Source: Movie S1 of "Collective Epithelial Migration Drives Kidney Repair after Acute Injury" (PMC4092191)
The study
The authors use a 405 nm (violet) confocal laser to injure a chosen stretch of the GFP-expressing kidney (pronephric) tubule in living, anaesthetised zebrafish embryos and larvae, and follow the tubule epithelium afterwards by time-lapse confocal microscopy.

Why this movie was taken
It is part of the basic description of the injury model and of the tubule after injury. The fish is a 12 dpf larva of the transgenic line ET11-9, which expresses GFP in the kidney tubule; it is related to Figure 1A. The signal, shown in grey, is GFP. The laser dose was chosen to bleach GFP by about half in the treated stretch, so reduced brightness at the start marks where the laser was applied. Each frame is a flattened confocal stack; frames are 20 min apart, 39 frames (about 12.7 h). No clock or scale bar is visible in the frames supplied. The paper does not explain the grey horizontal line or the black area below it.

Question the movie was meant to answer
What happens to the laser-treated stretch and to the tubule epithelium on either side of it over the hours after injury?

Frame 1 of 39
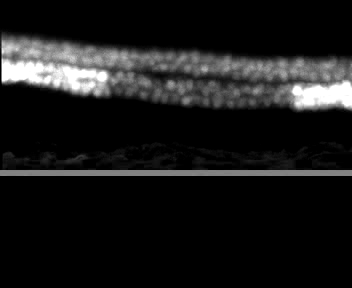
The pronephric kidney of a zebrafish larva is a pair of long epithelial tubes, each a single layer of cells around a narrow lumen. Fluid filtered at the glomerulus flows down the lumen toward the cloaca, driven by filtration pressure and, in many segments, by beating cilia, while the cells reabsorb and secrete solutes. This depends on an unbroken, polarised epithelium sealed by tight junctions, so dying cells must be removed and replaced without the tube leaking or blocking.

Two tubules run side by side here, probably the left and right pair. The ET11-9 line, which marks the distal tubule in embryos (PMC3399848), fills their cells with GFP, so individual cell bodies appear as rounded spots. One tubule is strongly fluorescent except for a long middle stretch with sharp borders, where the violet laser has bleached the GFP. The other is dimmer throughout, probably because it lies deeper. It is already about a fifth dimmer alongside the treated stretch than beyond it, so it may have caught some laser light and cannot be assumed uninjured.

The treated stretch is still intact: its cells remain in place, the tube keeps roughly its normal width, and it joins the bright epithelium at both ends. The dimming marks laser exposure, not yet death. The experiment now asks whether these cells survive, and whether the bright neighbours stay put or move in.

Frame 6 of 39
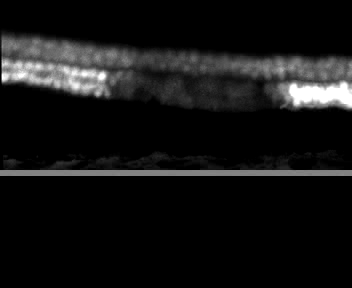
The treated cells are dying, and the injured stretch is losing its organisation as an epithelium. Over about 100 minutes their separate cell bodies fade into a faint haze, most steeply in the first hour. By now a notch interrupts the tube's outer edge and a dark gap lies near the brighter end. The laser exposure is over, so this further loss most likely means that membranes have failed and soluble GFP is leaking out. Imaging bleaching may add to it, but would not by itself blur the cells together. The frames cannot separate necrosis from late apoptosis.

A few dim cells persist at both borders, probably because they received less light. At the brighter end, the surviving epithelium has edged slightly into the injured stretch and now shows a thin projection, possibly an early migratory protrusion; the opposite edge has barely moved.

The neighbouring tubule has also dimmed most alongside the injury, so it may have received some laser light and is not a clean uninjured control.

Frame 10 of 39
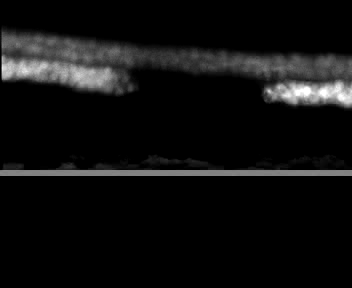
The injured stretch has now lost its GFP-filled epithelium, and the tubule's two living ends have begun to move toward each other. The dying sheet first broke into clumps, then into a few rounded remnants, and within about an hour these faded too, as expected if failing cells detach, leak GFP and fragment. Phagocytes may be clearing the debris, but they are unlabelled here, as are any dead remains or the basement membrane.

The brighter end's edge gained most of a tube's width, largely in one 20-minute step, but cell bodies behind it moved only about a third of that. The leading cells therefore probably spread forward, or partly bleached survivors at the border now form the front. The earlier projection lay along this path. Cell bodies at the opposite end also move in by about a quarter of a tube width, behind a tip of dimmer cells. The movement began while clumps still remained, so full clearance was not required.

Behind that end, the dark lumen between the cell rows disappeared just as the sheet broke up. The lumen has probably collapsed as the tube lost fluid pressure, or the cells are rearranging; a focal shift is less likely, because the neighbouring tubule changed little.

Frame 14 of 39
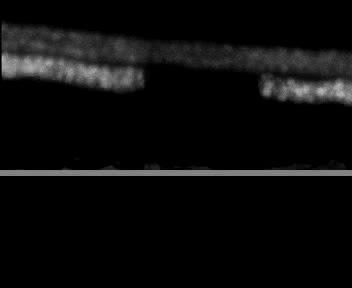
The two tubule ends are now reorganising into compact, full-width fronts while advancing slowly, so the gap has narrowed by only about a tenth in 80 minutes. At the end led by dim cells, brighter epithelium has moved up into the ragged tip, leaving a blunt edge. This suggests movement of a connected sheet or tube from behind, though loss of a few damaged tip cells could also contribute. The tip gains about half a tube width, but the neighbouring tubule beside it shifts the same way by roughly half as much, most clearly in the last step, so only the remainder is sure to be this end's own migration.

At the brighter end, the narrow tip has broadened across the tube and toward the neighbouring tubule, with little net advance. Its leading cells have probably changed shape and gripped the surface ahead, perhaps surviving basement membrane, which is unlabelled. Whether either end has sealed its lumen cannot be told.

Both tubules have dimmed, so imaging bleaching probably explains much of the fading, rather than new cell death. No division is visible; movement and reshaping account for the change so far.

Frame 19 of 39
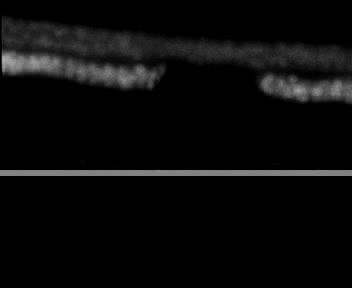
The two ends now behave differently: one migrates as a connected epithelium, while the other probes forward, withdraws and rounds off. At the blunt end, cell bodies several cells behind the edge move forward with the front, well beyond the slight drift of the neighbouring tubule. This supports collective migration rather than spreading by edge cells alone. The gap narrows by about a seventh, nearly all of it from this side. The blunt edge first splits into two small tips, then becomes slanted as the tip beside the neighbouring tubule outruns the other, probably because cells there have better traction, perhaps on surviving matrix.

At the opposite end, a faint projection extends for about an hour, then disappears, leaving a compact, rounded end with no net advance. It may have retracted, or its dim cells may have been lost; this weakens my earlier suggestion of a firm grip ahead. Cells behind this stalled edge still creep toward the gap, by about a fifth of a tube width, so they are probably crowding up behind it. Rounding could also reflect contractile tension or sealing, but the lumen is not resolved. No division is visible.

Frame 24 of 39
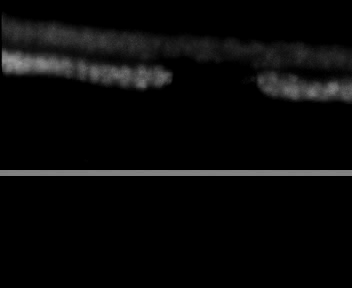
The epithelium behind the blunt end keeps moving steadily toward the gap and catches up with its stalled tip. Recognisable cell bodies several cells back advance by about two-thirds of a tube width, while the tip itself gains little. The neighbouring tubule on that side moves the same way by about half as much, yet on the other side of the wound it hardly moves, so this is not simple drift: its cells may be pulled along by the treated tubule, or be moving into their own dimmed stretch. The lagging outer side fills in, so the slanted front becomes full-width again. The leading position of that tip was therefore temporary, and its faint cells may have been overtaken, drawn back or lost. Darker bands now separate cell bodies behind the front, perhaps because the moving row is being stretched; individual membranes are not labelled.

The rounded end is not passive: within 20 minutes it begins a new faint projection, which lengthens for about an hour and then persists. Bright cells behind it shift about a quarter of a tube width toward the gap, while the neighbour beside them stays almost still, so this is probably a migratory protrusion beginning to gain ground, though a cell fragment remains possible. The gap remains open, and no division is discernible.

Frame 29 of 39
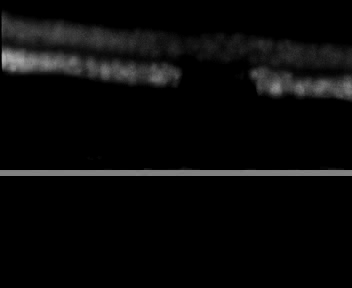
Both ends of the treated tubule now advance toward each other, narrowing the gap by about a sixth, while the neighbouring tubule begins to fail. Within the first hour its dim stretch loses much of its remaining GFP, and faint breaks divide it into clumps that still touch. The treated epithelium came apart in much the same way, so delayed death from stray laser light is likely; imaging damage could add to it. The neighbour's cells on either side also shift toward this stretch, by a third to half a tube width, either pulled along or starting their own migration.

The formerly rounded end changes most: it begins advancing after the first 20 minutes, and cell bodies behind its edge travel over half a tube width toward the gap. They move farther than the edge itself and fill in the rounded outer side, while a lobe beside the neighbouring tubule leads. The faint projection lay along this path, supporting a migratory role, although a fleck now ahead of the lobe could be its tip or debris.

At the blunt end, cells near the front outpace those farther back and spread apart, supporting stretching of a connected row. Because the two ends move in opposite directions, drift cannot explain both. No division is discernible, and the treated tubule remains interrupted.

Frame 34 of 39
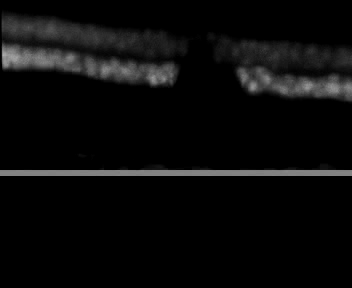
The tubule next to the injury has now broken too. Its clumped, very faint stretch holds together for an hour, then opens from the side facing the wound, and 20 minutes later a gap about a tube wide leaves only a trace at its outer edge. The dimming and clumping beforehand make delayed death from stray laser light likely; a mechanical tear or GFP falling below detection is also possible. It is certainly not an uninjured control.

The treated gap narrows by about an eighth. Both tubules also shift together toward the blunt end's side, which exaggerates the formerly rounded end's advance and hides the blunt end's, so their shares cannot be separated well. At the formerly rounded end, front and followers travel together, but about as far as the neighbour beside them. They gather into a bulb around a darker centre, perhaps a reopening lumen or just rearranged cells, while the tube behind narrows. One bright body gives way to two, but overlap or rearrangement could explain this as well as division.

At the blunt end, cells near the front are carried back less than those farther behind, so they are probably still pulling toward the gap. Faint tips at its outer corner extend, then disappear, suggesting failed protrusion or loss of damaged cells.

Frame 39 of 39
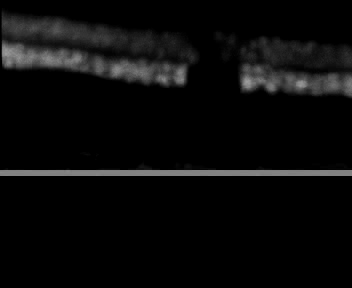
The treated gap keeps closing, narrowing by nearly a fifth. After the first step, both tubules shift back together, away from the blunt end's side, so the blunt end appears to leap forward and the opposite front to draw back. Cell bodies behind the blunt end move about as far as the neighbour beside them, so their own advance cannot be told from this shared movement. At the opposite end, bright cells behind the front move against the shift, toward the gap, and fill in its outer side. This end is therefore still migrating, and its slanted front becomes square as followers probably rearrange into the edge. The dark centre there disappears within about an hour, so it was more likely a passing cell arrangement than a reopening lumen.

The neighbouring tubule behaves like a second, delayed wound. Its last bridging trace vanishes and one margin breaks into faint remnants, so its gap widens, favouring delayed cell death over a clean tear. Its other end rounds up, with no clear advance beyond the shared shift.

After 12.7 hours the treated tubule remains open by over two tube widths. Movement and reshaping of surviving epithelium explain the closure seen; division is not discernible, and reconnection lies beyond this movie.

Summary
The pronephric tubule is an epithelial tube that must stay continuous to carry fluid, so lost cells have to be replaced by their neighbours. At the start, the laser-treated stretch was partly bleached but structurally intact. Over 100 minutes its cells lost their outlines, and by 3 h the GFP-filled epithelium there had disappeared, most likely through cell death. The surviving ends began advancing while debris remained. From 3 h to 12.7 h the gap narrowed by about 60%, at a nearly constant rate of about 0.4 tube widths per hour. The blunt end did about two-thirds of this, with cell bodies well behind the edge moving too, as expected of collective migration. The other edge stalled, rounded and sent out transient projections while cells behind it crept forward, then advanced after about 8 h. Later jumps of single fronts largely reflect both tubules shifting together. The neighbouring tubule, dimmer beside the injury from the start, broke into clumps at about 8–9 h and opened at 10.7–11 h. At 12.7 h both tubules were interrupted, and the treated one was still open by over two tube widths.

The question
Partly answered. The treated stretch loses its organisation and GFP (frames 1–10), and the epithelium on both sides moves in as connected tissue (frames 10–39). Opposite movement of the two ends, with follower cells travelling behind each front, rules out drift as the full explanation. No division is discernible, so movement and reshaping account for the closure seen, but without a nuclear or division marker proliferation cannot be excluded, especially outside the field. In younger embryos repair migration does not need division (PMC6131511), while stretching of the developing distal tubule stimulates it (PMC3399848), so division may follow later. GFP loss alone does not show how the cells died or whether remains persist. Reconnection, lumen sealing and recovery of flow are not shown, and the damaged neighbour is not an uninjured control.

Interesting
First, the two fronts keep different schedules between 3 and 8 h, although the gap closes almost evenly. The ends may differ in damage or segment identity. Flow is a weaker explanation, because repair migration in 2-day embryos is largely independent of it (PMC6131511), though a 12-day larva may differ. The difference is clear in this fish, but its cause is a guess. Repeating the injury with known proximal–distal orientation, with and without blocked filtration, would test it.

Second, both fronts were at times led by the corner beside the neighbouring tubule (frames 19 and 29) before squaring off. Surviving matrix or the neighbour may offer traction there. I am moderately sure of the pattern and unsure of the cause. Labelled laminin and actin, or injury away from a neighbouring tubule, would test it.

Third, the neighbouring tubule began to come apart about 5 h after the treated epithelium disappeared and opened about 8 h after it. Its cells beyond one side of the dim stretch had already been moving toward it for hours, either dragged by the treated tubule or migrating before any visible gap. A low laser dose may cause slow death, although tension, imaging damage or GFP loss is possible. I am confident of the signal loss, moderately confident of death and unsure what moves the cells. A graded laser dose with a death reporter, a membrane label and an imaged but untreated tubule would separate these.

